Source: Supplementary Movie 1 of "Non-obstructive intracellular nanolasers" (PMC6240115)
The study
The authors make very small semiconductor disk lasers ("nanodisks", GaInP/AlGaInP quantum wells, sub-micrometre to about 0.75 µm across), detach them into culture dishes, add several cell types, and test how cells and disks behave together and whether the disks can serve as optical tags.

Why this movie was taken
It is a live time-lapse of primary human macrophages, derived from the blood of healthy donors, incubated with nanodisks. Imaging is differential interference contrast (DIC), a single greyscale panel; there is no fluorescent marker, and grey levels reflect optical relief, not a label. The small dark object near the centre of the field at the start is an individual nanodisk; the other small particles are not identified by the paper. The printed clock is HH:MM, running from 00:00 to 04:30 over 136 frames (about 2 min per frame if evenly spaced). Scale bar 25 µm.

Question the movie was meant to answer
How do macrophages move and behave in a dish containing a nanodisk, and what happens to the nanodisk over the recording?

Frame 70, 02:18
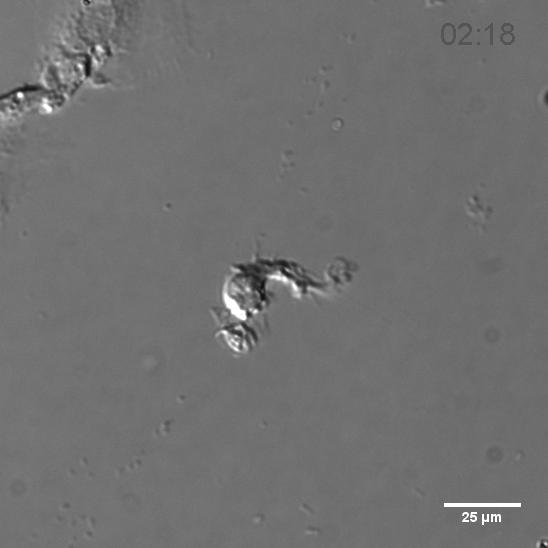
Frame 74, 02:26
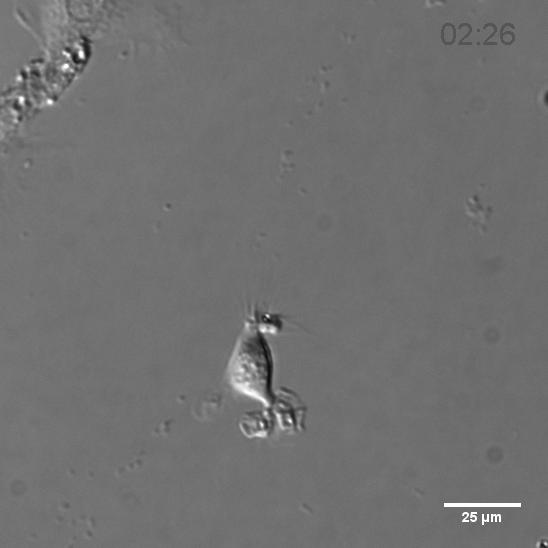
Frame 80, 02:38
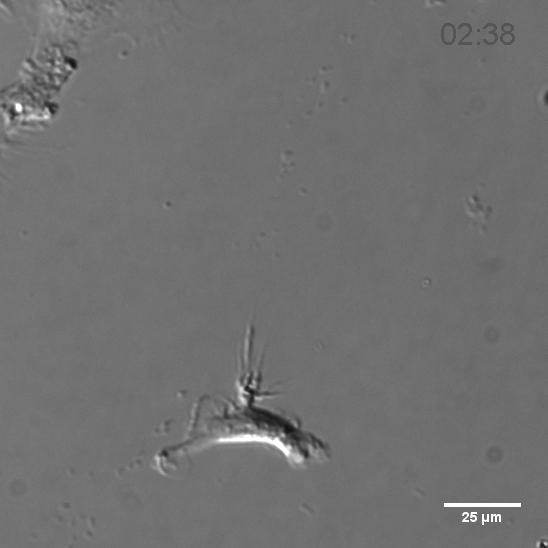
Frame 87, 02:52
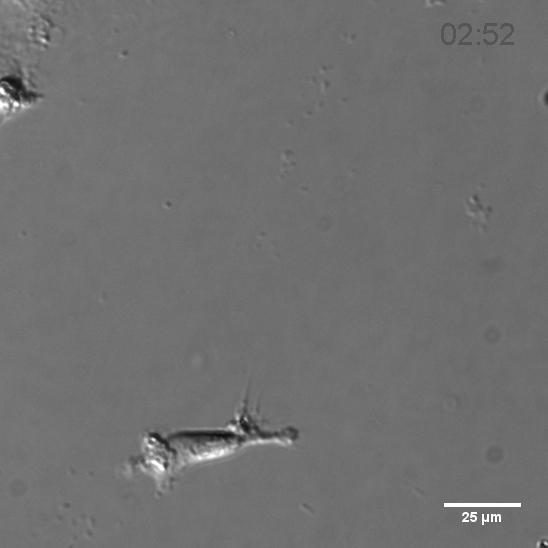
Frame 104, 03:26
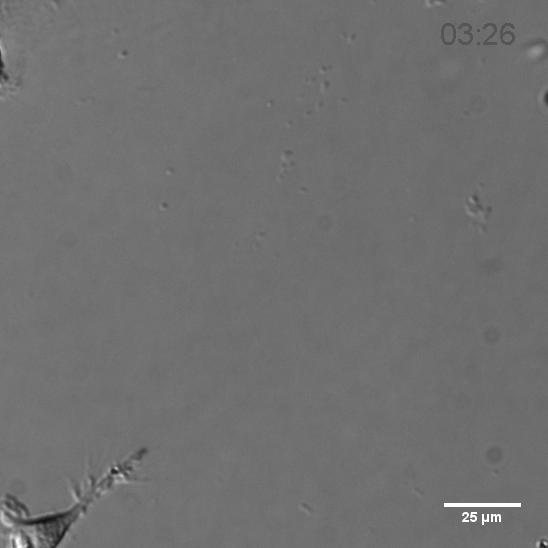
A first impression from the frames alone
The captured nanodisk stays at the trailing pole instead of moving to the cell centre. Seen: the disk-like granule shows within the cell's outline by 02:14 and is then carried in the side arm that becomes the tail. It stays in that tail through a renewed tug-of-war, a restored front and the final run, until 03:54, about 100 min, apart from a late slide of about 7 µm toward the body. Established: phagosomes are generally transported inward along microtubules, although bidirectionally, while surface-bound particles can be swept rearward by actin flow. Inference: the persistent rear position raises the chance that the disk was surface-held or in a peripheral compartment still tied to cortical actin. It could also have been stranded when the front that captured it became the tail. This bears directly on the internalisation reading.

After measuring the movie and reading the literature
Captured nanodisk rides in a macrophage's tail
In the one capture filmed, a crawling human macrophage passes over a sub-micrometre disk, turns back, and then carries the disk in its trailing part for most of the next 100 minutes; the movie cannot show whether the disk is inside the cell or stuck to its surface.

The test that would settle whether the disk is inside the cell, a membrane or lysosome label, cannot be run: this is one unlabelled DIC movie with one capture.

What is seen. A compact macrophage reaches a disk at 01:56. The disk is hidden for five frames and shows again at 02:10. In its first three sightings (66-68) it lies close to the body centre, at the junction with a side arm, and in two of them on the leading side. From 02:20 the position is clear: on the trailing side in 23 of 23 resolved frames to 03:18 (25 of 25 with a wider velocity window), and outside the body core in 23 of 25. The two exceptions (81-82) are when the knot is pulled tight against a broad body. After that the body leaves the field, and the disk is seen in the tail shaft until about 03:54. It is never seen to settle by the cell centre, but it is unresolved in 9 of 53 frames from 66 on, and its identity rests on continuity: image matching alone beats look-alikes in only 11 of 44 frames.

Why the rear. At every sighting up to 02:22 the disk is within 5.7 µm of where it lay on the dish, while the body centre moves from 14 µm short of it to 8-10 µm past it and back. The simplest reading, inferred and not tested, is that the cell overran the disk and turned, leaving the contact site in its tail. Flow-driven sweeping or active retention are not excluded. The late slide is about 11 µm, more than stated, and tail texture on both sides moves the same way, though that measure is noisy.

What it means for internalisation. Little. Small phagosomes in macrophages move both ways and often leave the nuclear region (PMC5719076), and lysosomes go to the rear in migrating dendritic cells (PMC8184920). A tail position fits a sealed compartment and a surface-held disk. A disk-like granule in the spread neighbour lies near its nucleus, but it is not a proven disk.

The paper states that the cell internalizes and transports the disk, without giving its place in the cell; Figs 3 and 4 and Supplementary Figs 5 and 6 show other cells, and a referee raised the inside/membrane doubt. Verdict: a real single example of known small-particle behaviour, with modest interest.

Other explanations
Question A, other causes of the rear position: active rearward sweeping by cortical actin flow, about 15%. A stationary disk during overrun does not need it, but a flow clutched to the dish would look the same. Active retention or transport of a phagosome to the rear, as for lysosomes in migrating dendritic cells (PMC8184920), about 15%; no marker. Misidentified granule, about 10%: template evidence is modest and there are four gaps, but the disk vanishes from the dish, a doublet appears 3 µm away, and a near-original image returns at 113-118.

Question B, separate from A: inside or outside? Internal for most of the span about 60%, surface-bound or under the cell about 40%. These are judgements, not measurements.
For inside: the authors' confocal and spectral evidence in other cells, and small phagosomes in macrophages often leave the nuclear region.
For outside: no settling at the centre, and one disk under a cell edge in Supplementary Fig. 6 III.
Neutral: the disk's offset from the tail midline is 0.2-0.5 µm at 113-116 but 0.8-1.1 µm at 110 and 112, in a 3-4 µm textured strip.

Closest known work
Nearest for particles: PMC5719076 (passages opened), macrophage phagosome transport depends on size; 1 µm phagosomes move both ways and 82% leave the perinuclear region after reaching it. Same: a small particle in a macrophage need not stay central. Differs: no crawling cell with a tail, known internal particles.
Nearest for rear position: PMC8184920 (passages opened), lysosomes at the rear of migrating dendritic cells and perinuclear in non-polarized ones. Differs: organelles, other cell type.
PMC13503823 (passages opened): endolysosomes and endocytosed chemokine at the T-cell uropod. Differs: no solid particle.
PMC12849310 (passages opened): surface beads show no net movement in detached Dictyostelium, and it cites beads on migrating adherent cells as stationary relative to the dish. Same as the overrun phase here. Differs: amoeba.
Listings only: PMC5299216, PMC13117700.
Left as new: one long single-particle record in the tail of a human macrophage, n=1.

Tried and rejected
First drift estimate: cells crossed the window; replaced by static debris. First template: wrong coordinates, flat background. Global 11x11 search: often jumped elsewhere. Automatic linking: wrong at the gap frames and at 75, 89, 91-92; dropped or corrected by eye. Template score as sole proof of identity: rejected, false matches reach 0.90. Fixed-line tail kymograph: off the disk by up to 4 µm; replaced. My earlier wording that the body passed 23 µm beyond the disk was wrong: it moved about 23 µm in total and passed it by 8-10 µm. DIC contrast as an inside/outside test: not attempted.

